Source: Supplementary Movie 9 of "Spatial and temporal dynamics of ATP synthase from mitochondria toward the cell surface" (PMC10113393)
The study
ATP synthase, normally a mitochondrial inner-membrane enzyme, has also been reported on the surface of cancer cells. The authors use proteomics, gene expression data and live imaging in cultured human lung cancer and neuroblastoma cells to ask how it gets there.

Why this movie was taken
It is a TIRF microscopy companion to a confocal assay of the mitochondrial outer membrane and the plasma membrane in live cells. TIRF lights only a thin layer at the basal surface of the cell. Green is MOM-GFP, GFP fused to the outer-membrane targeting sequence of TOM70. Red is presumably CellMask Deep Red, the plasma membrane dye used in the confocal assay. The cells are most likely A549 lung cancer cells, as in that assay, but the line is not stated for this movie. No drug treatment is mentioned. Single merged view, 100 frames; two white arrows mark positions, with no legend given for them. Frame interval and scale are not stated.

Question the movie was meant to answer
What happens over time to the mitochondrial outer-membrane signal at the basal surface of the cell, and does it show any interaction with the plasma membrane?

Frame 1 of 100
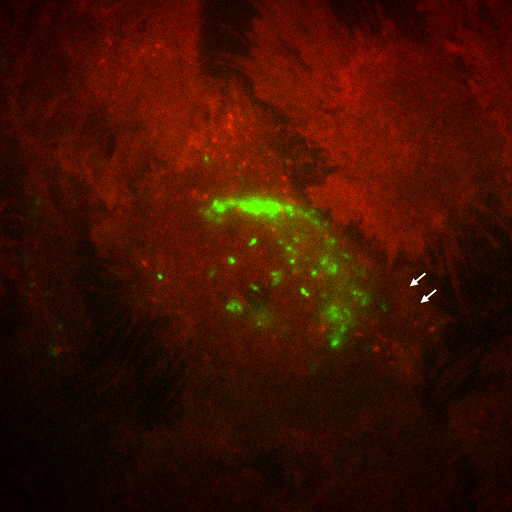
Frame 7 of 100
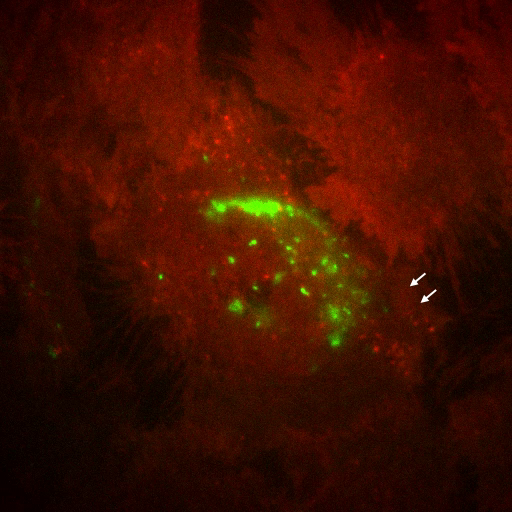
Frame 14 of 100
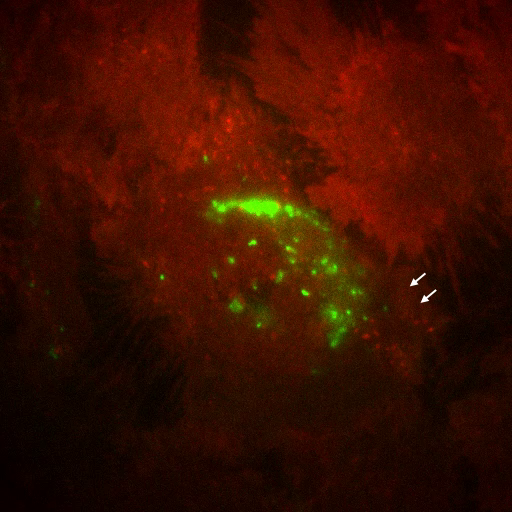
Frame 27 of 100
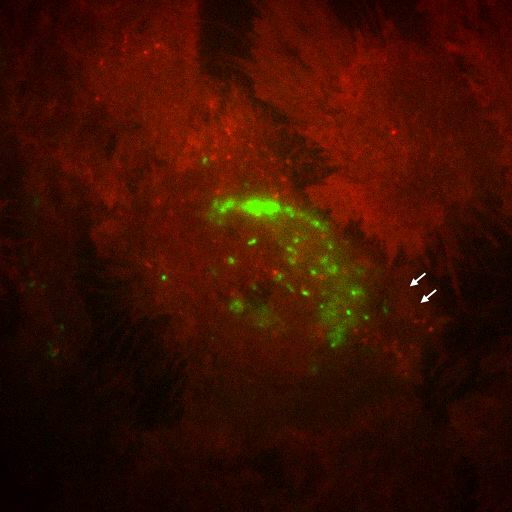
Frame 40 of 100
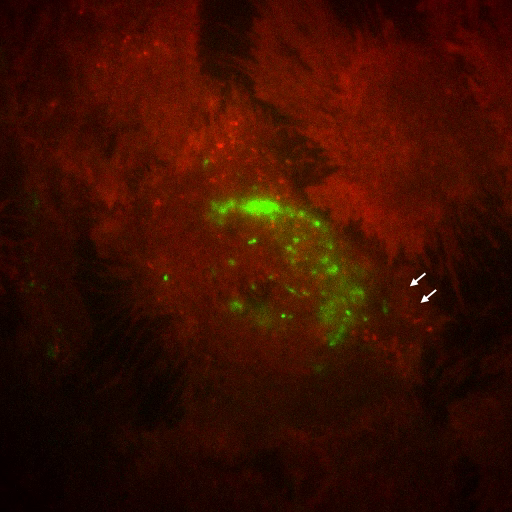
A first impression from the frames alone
Mitochondria around the cell creep inward from several sides, as if carried by a slowly converging cortex. Seen: the dot opposite the arrows moves toward the cell middle at a nearly even pace through all sampled frames. The structure above the dense mass moves inward in a different direction, and the arrowed dots move slightly inward from the other side. Structures already near the middle shift much less, and the neighbouring cell's margin hardly moves. Drift of the stage would move everything the same way, so this is convergence within the cell. Known: cortical actin in spread cells often flows centripetally, and mitochondria can bind actin or cortical anchors. Inference: these mitochondria may be coupled to flowing cortex, or slowly pulled by dynein or by cell contraction. An organelle could then stay beside the plasma membrane for a long time while being moved by it, without docking in the fusion sense.

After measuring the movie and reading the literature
Mitochondria and dye-marked spots drift inward together
At the underside of one living cancer cell, most of the few mitochondria near the edge, and most membrane-dye spots there, creep toward the cell middle from three sides at about one micrometre per minute while the cell outline and neighbouring cells stay put; the cause was not tested.

First, what is missing: no actin or microtubule marker and no inhibitor accompany this movie, the pattern is clear in one cell only, and it does not clearly repeat in the two other movies tracked. A test pairing every mitochondrial track with its nearest dye track found no cell-wide correlation. The cause is therefore open.

The motion itself is real. The red channel shifts by 0.35 px or less, and edges, gaps and retraction fibres with good correlation stay within 1 px. The isolated MOM-GFP dot on the left travels about 14 px toward the middle at an almost constant rate, and the structure above the dense mass about 16 px downward. The arrowed dots move a few pixels left during their short lives. Two further green objects at the right edge stay still, so the count is 4 of 6. The free end of the mass hardly moves. Across all longer green tracks the field converges, with faster inward motion farther out, although many of these tracks share the dense arc and are not independent.

The dye channel adds a second kind of object. Of 10 dye puncta followed for 95 frames or more in the left, top and right edge sectors, 9 go inward. Puncta outside the cell show no net radial motion. Farther in, only 1 of 6 red tracks at 40-80 px is inward, so the effect belongs to the edge. On the left, a red and a green streak run side by side, and at the top the mean velocities agree. Scale bar and times in Supplementary Fig. 5 give about 1.2-1.5 µm/min.

Slow motion of unlike neighbours inside a fixed outline fits centripetal actomyosin flow, which I favour at about 60%. Contraction of the cell body between fixed adhesions (20%) cannot be separated from it, and transport along microtubules (15%) is helped by the edge objects that do not take part. Whether any mitochondrion is bound to the cortex is untested.

The passages and figures read in the source paper use this movie only for 'possible fusion events'. Vesicles flowing in with actin arcs at the cell edge are published (PMC8076160). What remains new is mitochondria among the passengers in one A549 cell. The practical point is a caution: a mitochondrial signal at the basal membrane of this cell may be moving inward rather than staying docked.

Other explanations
1. Contraction of the cell body or cytoplasm between fixed adhesions: about 20%. It would carry all cargo and keep edges still. Against: inner organelles hardly move. Not separable from flow here.
2. Dynein or other microtubule transport: about 15%. For: inward direction, and not all edge objects take part, which fits cargo-by-cargo motion; one green spot darts -16 px in 45 frames. Against: steady, pause-free, slow motion shared by neighbouring unlike objects; dynein is normally many-fold faster (established knowledge).
3. Stage drift, magnification or focus change: under 3%; neighbours and edges are static.
4. TIRF depth change giving apparent shifts: about 2% overall; possible for the arrowed dots, which appear and fade, not for 13-20 px steady travel.
5. Colour bleed-through: rejected for the left pair, whose red and green streaks stay 10-17 px apart. Faint green at the right dye puncta is probably bleed-through and was left out of the count of six, but such spots were not all removed from the whole-field green statistics.

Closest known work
PMC8076160 (opened) is nearest: caveolin-1 vesicles near the edge of U2OS cells flow inward with contractile actin arcs, while perinuclear ones move irregularly. Same pattern and same 1 s frame interval; differs in cargo and in having actin labelled. What is left as new is only mitochondria among the cargo, in one A549 cell, without an actin label.
PMC7759381 (opened): mitochondria, ER and F-actin co-move under actomyosin and dynein forces in frog egg extract; not an adherent cell.
PMC9065997 (opened): Myo19 carries mitochondria on actin; a possible linker, no retrograde flow in the passages read.
PMC5793800 (opened): Miro and Myo19 couple mitochondria to actin; no retrograde-flow passage found.
PMC12849310 (abstract only): cortical actomyosin flows while membrane components and surface particles stay still.
Older work on ER or mitochondria and retrograde flow is recalled but was not found, so a lead only.

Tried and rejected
Stage drift and zoom. Random-direction null and bootstrap of divergence. Four choices of cell centre gave the same sign. Pairing every green track with the nearest red track came out against a cell-wide shared flow: r -0.17 in vx (p 0.36), 0.29 in vy (p 0.12); agreement is local, at the left dot and top structure. The left neighbour's green spots move in mixed directions. Repeats in Movies 10 and 7: weak or absent.

